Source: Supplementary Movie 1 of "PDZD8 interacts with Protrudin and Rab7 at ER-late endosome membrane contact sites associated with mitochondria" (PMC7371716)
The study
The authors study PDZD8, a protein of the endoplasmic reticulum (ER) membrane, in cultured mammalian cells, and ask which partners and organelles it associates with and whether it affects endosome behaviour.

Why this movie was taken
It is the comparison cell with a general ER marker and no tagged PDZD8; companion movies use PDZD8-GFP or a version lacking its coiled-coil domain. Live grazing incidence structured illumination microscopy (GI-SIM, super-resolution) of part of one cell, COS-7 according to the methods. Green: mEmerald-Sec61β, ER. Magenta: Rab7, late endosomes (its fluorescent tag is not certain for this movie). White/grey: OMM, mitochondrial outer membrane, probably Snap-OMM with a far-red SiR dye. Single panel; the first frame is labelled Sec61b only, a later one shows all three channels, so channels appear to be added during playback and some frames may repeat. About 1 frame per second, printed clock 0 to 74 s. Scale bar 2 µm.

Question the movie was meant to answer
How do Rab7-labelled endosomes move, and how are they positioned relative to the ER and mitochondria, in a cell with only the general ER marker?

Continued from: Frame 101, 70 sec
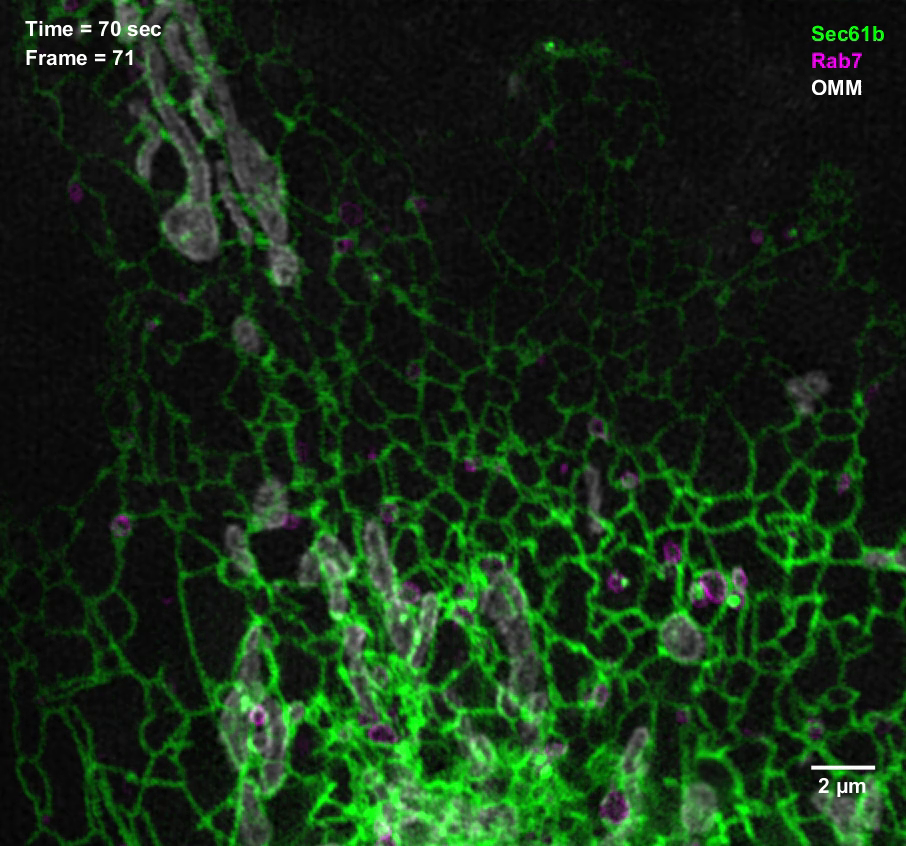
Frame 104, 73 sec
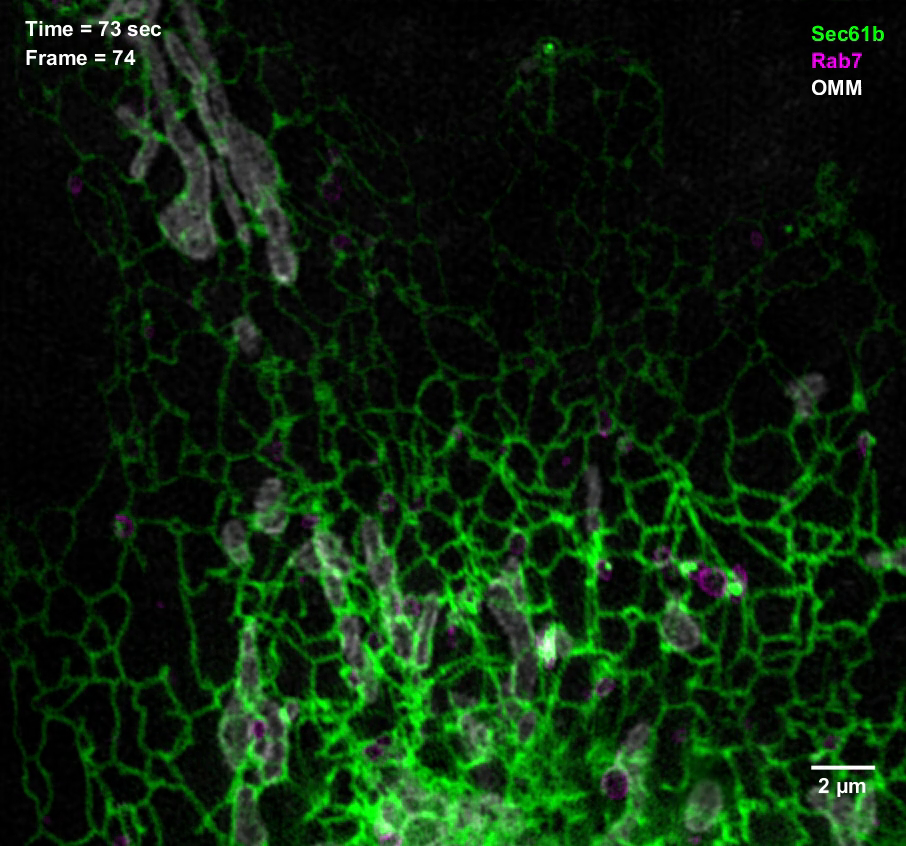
Motors now haul a compact Sec61β-rich body out of the dense centre, past the side of the long mitochondrion. It covers about 4 µm in all, roughly 2 µm of that between 71 and 72 s, a fast microtubule run. A Rab7 body lies beside it at 70 s, falls about 1.3 µm behind at 72 s, and is probably the spot at its rear by 73 s, so the two may be loosely linked or share a track. The body also seems to carry OMM, but it passes another mitochondrion, and Rab7 over strong Sec61β would look the same.

The long mitochondrion's outer tip narrows and points outward from 72 s with a Rab7 body at its end. This is probably the endosome it already held there, although Rab7 is faint at 71 s and a replacement is possible. Nearer the cell's side, an endosome barely moves until 72 s, then runs about 1.2 µm outward. ER tubules converge on it and Sec61β marks it, so it may be pulling ER along.

The large endosome keeps its two ER-bearing spots, although one shifts about 0.8 µm around it. Nearby polygons give way to straight tubules radiating from one junction, suggesting tension or microtubule alignment. Even without tagged PDZD8, these contacts remain mobile and exchangeable.

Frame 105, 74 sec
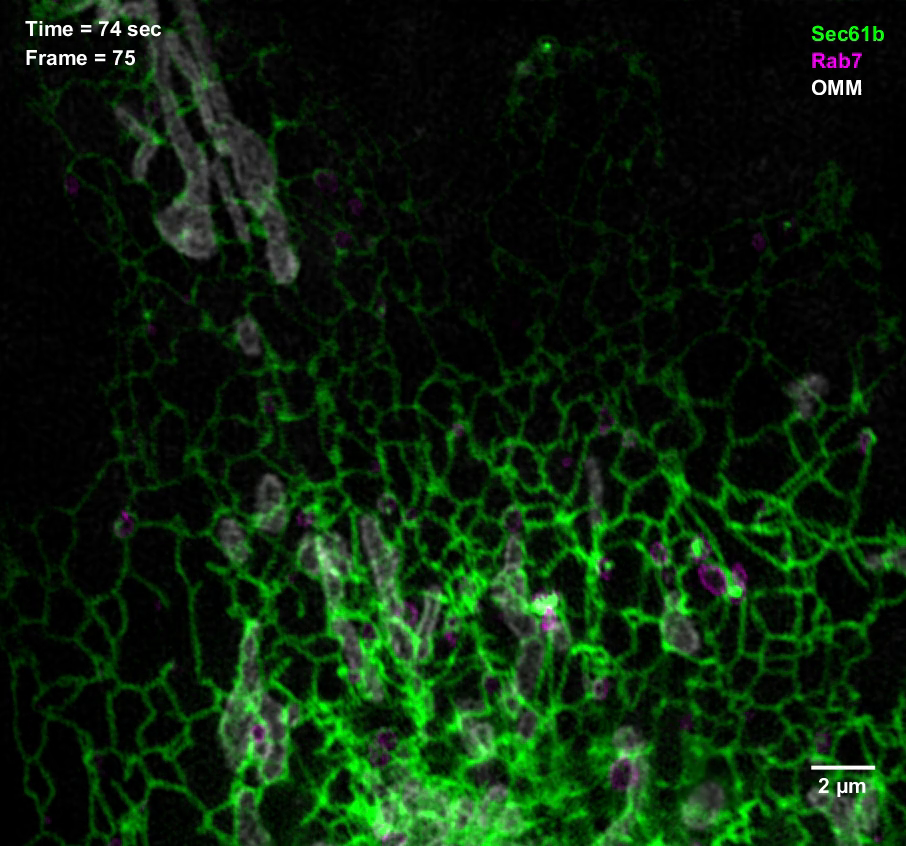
The fast-moving body from the dense centre keeps going, and its Rab7 passenger goes with it. Both cover about 1.3 µm outward in this last second, with Rab7 still at the rear, which favours linked cargo over chance overlap. A paler OMM-labelled lump that lay beside the body stays behind, so it is probably a neighbouring mitochondrion. Rab7 also fringes the body's outer side, so late-endosomal membrane carrying ER is more likely than a mitochondrial fragment.

The long mitochondrion's narrow tip extends outward by roughly 0.8 µm while its Rab7 body stays at the end. A link or shared motor pull would explain this, with the endosome perhaps leading the extension.

Beside the large endosome, one Sec61β spot moves about 0.7 µm outward while the other remains, so the gathering is loosening again. The ER stays continuous as the radiating tubules rearrange. Over 74 s, late endosomes in this cell pair repeatedly with ER and mitochondria, mostly for seconds, though one mitochondrion probably holds the same Rab7 body throughout; one cell cannot show how PDZD8 changes that.

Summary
The cell keeps its ER continuous while motors carry Rab7 late endosomes through it, probably along microtubules shared with ER tubules and mitochondria. ER polygons reshaped from 0 to 74 s without the network breaking up. Endosomes alternated pauses with runs in both directions, often near or above 1 µm/s, consistent with kinesin and dynein. One carrying a Sec61β dot moved outward early, reversed inward by 19 s, then repeatedly joined and left a large endosome (31–42 s). No clear fusion or fission was seen.

Partnerships with mitochondria varied. A tip pairing opened by 19 s and another endosome left by 20 s. By contrast, the hooked mitochondrion held a Rab7 body in its bend from 0 s, kept it at its tip when it straightened at 38 s and folded again (62–63 s), and probably still had it at 74 s. An ER tubule shot out by several micrometres behind a bright, organelle-bearing tip (50–56 s), and a compact Sec61β body left the dense centre with Rab7 at its rear (70–74 s). Peripheral ER signal faded, probably through bleaching or focus drift, which limits late tracking there.

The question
The movie answers this partly. It shows clearly that late endosomes move in stop-and-go, bidirectional fashion (3, 19, 31–39 s) and that most lie on or beside ER tubules (19, 39, 58, 74 s). Near mitochondria, contacts range from a few seconds (49–50, 66–67 s) to more than a minute in one case (0–74 s, with Rab7 weak around 36–38 and 71 s). Some shared movement favours flexible links (38, 47–49, 62–63, 72–74 s), but sliding and separation (42, 50–54 s) argue against rigid anchors.

It cannot separate tethering from shared tracks, crowding or chance overlap, because the net is dense, microtubules are unlabelled and Sec61β marks ER generally. Rab7 and OMM also cannot be told apart where they overlie Sec61β. One cell cannot show what PDZD8 adds; that needs quantified comparison with the companion movies.

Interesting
1. Bright Sec61β dots travel with Rab7 bodies, yet change side and partner (14, 39, 54, 66 s); two flank the large endosome at 70–73 s. They could be detached or attached ER pieces, or ER-phagy cargo. Association is fairly sure, topology is not. Test with correlative electron microscopy, a pH-sensitive tandem ER reporter and loss of ER-phagy receptors.

2. Compact Sec61β bodies with Rab7 or OMM signal run rapidly (46–50, 70–74 s), and one leads an ER tubule (50–55 s). They may be small late endosomes towing ER, a known route of tubule extension (PMC8472773), or mitochondrial fragments moving with ER. Rab7 fringes favour the first for the two runs; confidence is low for the tubule tip. Test with separately displayed channels, matrix markers and loss of ER–endosome tethers.

3. A peripheral rod-shaped mitochondrion (19 s) appears round at 39 and 58 s, then lobed at 74 s, assuming it is the same one. This could be reversible rounding from calcium, light stress or lost motor tension. Confidence is moderate. Test with membrane-potential and calcium sensors, and lower light doses.

